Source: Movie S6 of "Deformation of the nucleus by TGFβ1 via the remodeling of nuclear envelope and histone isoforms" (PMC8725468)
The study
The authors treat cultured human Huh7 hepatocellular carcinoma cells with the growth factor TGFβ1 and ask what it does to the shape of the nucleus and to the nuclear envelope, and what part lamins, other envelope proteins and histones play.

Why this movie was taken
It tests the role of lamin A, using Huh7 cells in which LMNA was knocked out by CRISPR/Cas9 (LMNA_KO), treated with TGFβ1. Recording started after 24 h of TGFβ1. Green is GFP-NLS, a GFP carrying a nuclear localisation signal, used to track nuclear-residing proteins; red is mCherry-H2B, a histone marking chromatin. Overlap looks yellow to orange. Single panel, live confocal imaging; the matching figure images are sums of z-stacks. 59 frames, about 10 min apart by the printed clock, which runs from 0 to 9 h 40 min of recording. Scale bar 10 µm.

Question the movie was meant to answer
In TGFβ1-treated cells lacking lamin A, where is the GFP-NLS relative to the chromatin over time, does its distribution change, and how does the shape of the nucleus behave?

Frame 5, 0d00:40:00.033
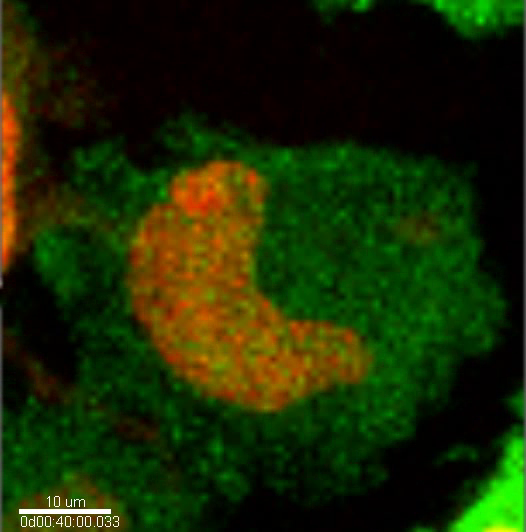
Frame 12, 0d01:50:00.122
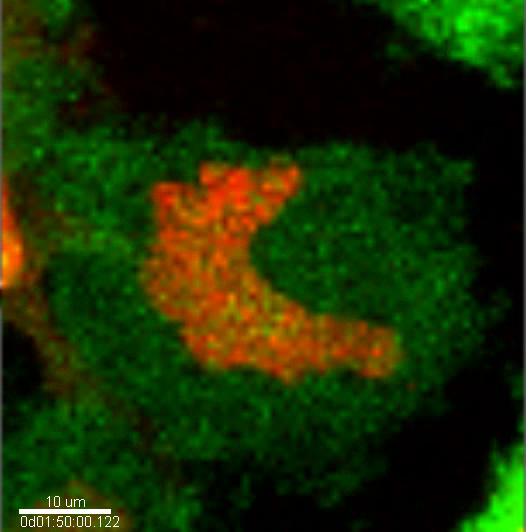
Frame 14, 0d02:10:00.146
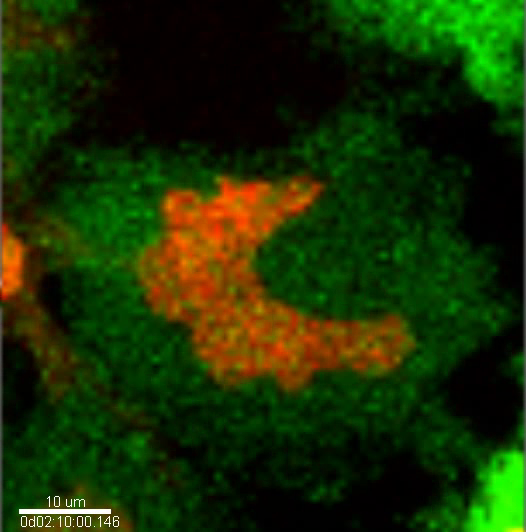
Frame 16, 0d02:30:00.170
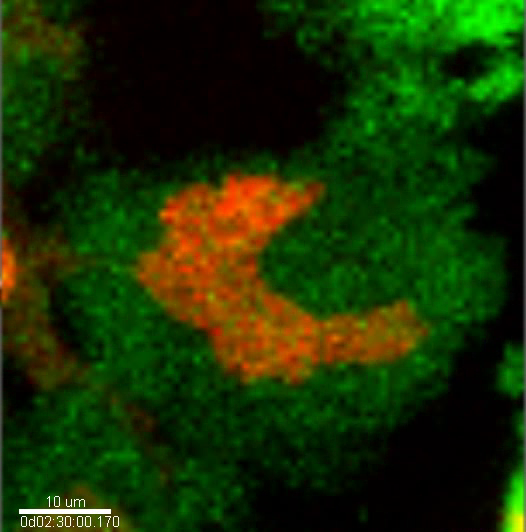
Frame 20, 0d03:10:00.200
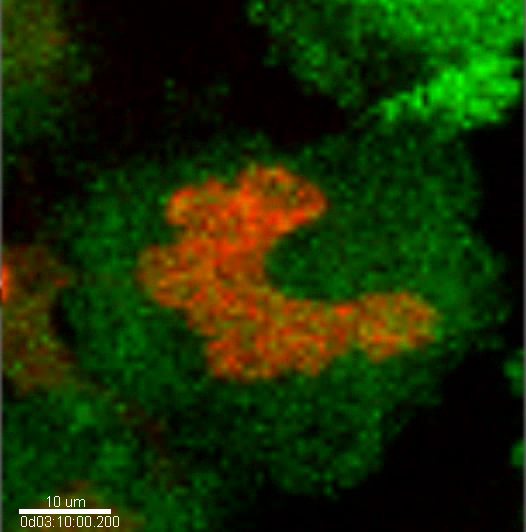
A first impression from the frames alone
Dense chromatin appears at the presumed tear and seems to spread along the nucleus over hours. In the frames, dense mCherry-H2B first appears within one 10 min step (frames 4-5), only in the upper lobe that had been H2B-thin. It then covers the upper arm (about frames 12-16) and, by about frames 37-45, much of the back lobe too. The lower arm and end lobe stay thinner, so the nucleus ends up split into a dense half near the presumed tear and a dilute half away from it. Focal condensation at ruptures is known from Lmna-null fibroblasts (PMC4962089). Slow spreading over hours would be a different behaviour. Inference: chromatin may compact progressively where ions, cytosolic factors or BAF enter, or it may be drawn from the far end toward the tear. A thicker, rounded-up upper half could mimic all of this.

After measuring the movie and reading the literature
Chromatin brightens at a nuclear tear and widens
In one lamin A-lacking cell whose torn nucleus did not regain its nuclear protein for nine hours, labelled chromatin brightened first near the probable tear and then over about half of the nucleus without fading, but a lamin A-expressing cell showed a similarly wide brightening before it faded.

What cannot be settled comes first. These are projected images, so density per volume is untested; nothing identifies a cause; and only one knockout cell exists, so the effect of failed repair is untested.

What is seen. The nucleus tears between frames 4 and 5: GFP-NLS leaves and does not return. In the same step mCherry-H2B brightens in the upper lobe, beneath the largest gain in cytosolic GFP. The edge of the brighter zone advances from 0.16 to about 0.5 of the chromatin by 4 h, then slowly to 0.56-0.68. The dense share grows from 0.09 to 0.45 in 9 h. The first reader's observation therefore holds, with two corrections: the peak moves inward while the original tip thins again, and most of the advance is early.

Comparison. Torn-end brightening occurs in four clear events in three cells: this one, two in S3 and one in S4B. S5B is ambiguous and a mock nucleus shows none. A matched measurement weakened the more interesting claim. In S3, where lamin A is present, the first event also widened, to 0.65-0.70 of the chromatin, and at 2 h its dense share was larger than the knockout's (0.30 against 0.15). The second stayed within 0.25. S4B kept low lamin A in the bright lobe, yet the zone did not widen and partly declined. Widening therefore is not special to the unrepaired nucleus. Only the lack of fading differs: S3's first event fell to 0.07 by 8 h. That is one cell against one, with different reporters.

Compaction or height? The near half loses 19% of its area while brightening 49%, which rounding up would also give. H2B and GFP are correlated before the tear and not afterwards (0.43 to -0.14), which leans towards compaction, but cell height varies too. Transfer from the far lobe cannot be tested, because total H2B drifts.

The paper displays the brightening (Fig. 3C, E, H) without describing it. Its TEM is read as lower packing where H1 and H3K27me3 gather, and those marks do not cluster significantly in knockout cells; both sit awkwardly with a heterochromatin account. Supplementary images could not be viewed.

Focal, temporary condensation with contraction at ruptures is known from Lmna-null fibroblasts (PMC4962089). This is a new case of that, at most longer lasting and wider. Volume-resolved H2B in many knockout ruptures, with and without resealing, would be needed to go further.

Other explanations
(1) Rounding up in z (about 30% as main cause). Images are z-sums by the legend; smaller area with brighter pixels fits it equally well. Against: pixelwise H2B-GFP correlation falls from 0.43 before rupture to -0.07 and -0.14 later, and GFP over dense relative to other chromatin goes 1.08 to 0.96. Weak: cytosolic GFP beside the dense half is also lower in most frames, and total H2B in S3 falls about 10% in its condensed phase (506 to 453), so z-sampling is not fully conserved. (2) Chromatin drawn from the far lobe: far half grows in area but brightens slightly, total not conserved; about 10%, possible as a part. (3) Actomyosin squeezing or lobe folding unrelated to the tear: in S3 the two torn lobes, not the others, brighten most, against coincidence; rupture-triggered contraction remains open and untested. (4) Bleaching, gain or splicing: rejected; the contrast is within one nucleus and frame differences are even. (5) Cell dying: not seen in 9 h, not excluded later.

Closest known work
Nearest, opened: PMC4962089. In Lmna-knockout MEFs, severe, slowly recovering ruptures are followed by local nuclear contraction and focal chromatin condensation triggered at the rupture site, seen as temporarily raised H2B; also in LMNA-knockout HT-1080. Same: reporters, onset, site, lamin A/C loss. Left as new: brightening that does not fade in 9 h after unrecovered rupture, and its widening to about half of the H2B mass, in one cell. PMC8725468 (source, opened): same movies; reports area regression and failed GFP return, not H2B density. PMC12669966 (opened, passages): blebs are DNA-poor, and BAF/emerin enrichment after rupture is said to aid compaction; fits the thin lobe before rupture, but blebs there stay DNA-poor. Abstracts or openings only, not opened: PMC11883270, PMC11883274, PMC5527285, PMC9617480.

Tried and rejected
Withdrawn: that brightening stays local when lamin A is present. The matched edge measurement shows S3 event 1 reaching 0.65-0.70. Withdrawn: S5B as a weak positive; with a full mask its tip ratio is 1.05-1.14 before, 1.15-1.27 after and 1.11-1.13 at the end, so ambiguous. Rejected: plain length coordinate (unstable ends in frames 1-3); the cumulative-H2B coordinate still mixes side lobes when the arm folds. A conservation test failed (total H2B drifts). GFP as a height proxy separates compaction from rounding only weakly. The automatic lamin A cluster finder picks wrong spots when no plug exists. Mock S1: 0-76 px dense patches against thousands after ruptures.

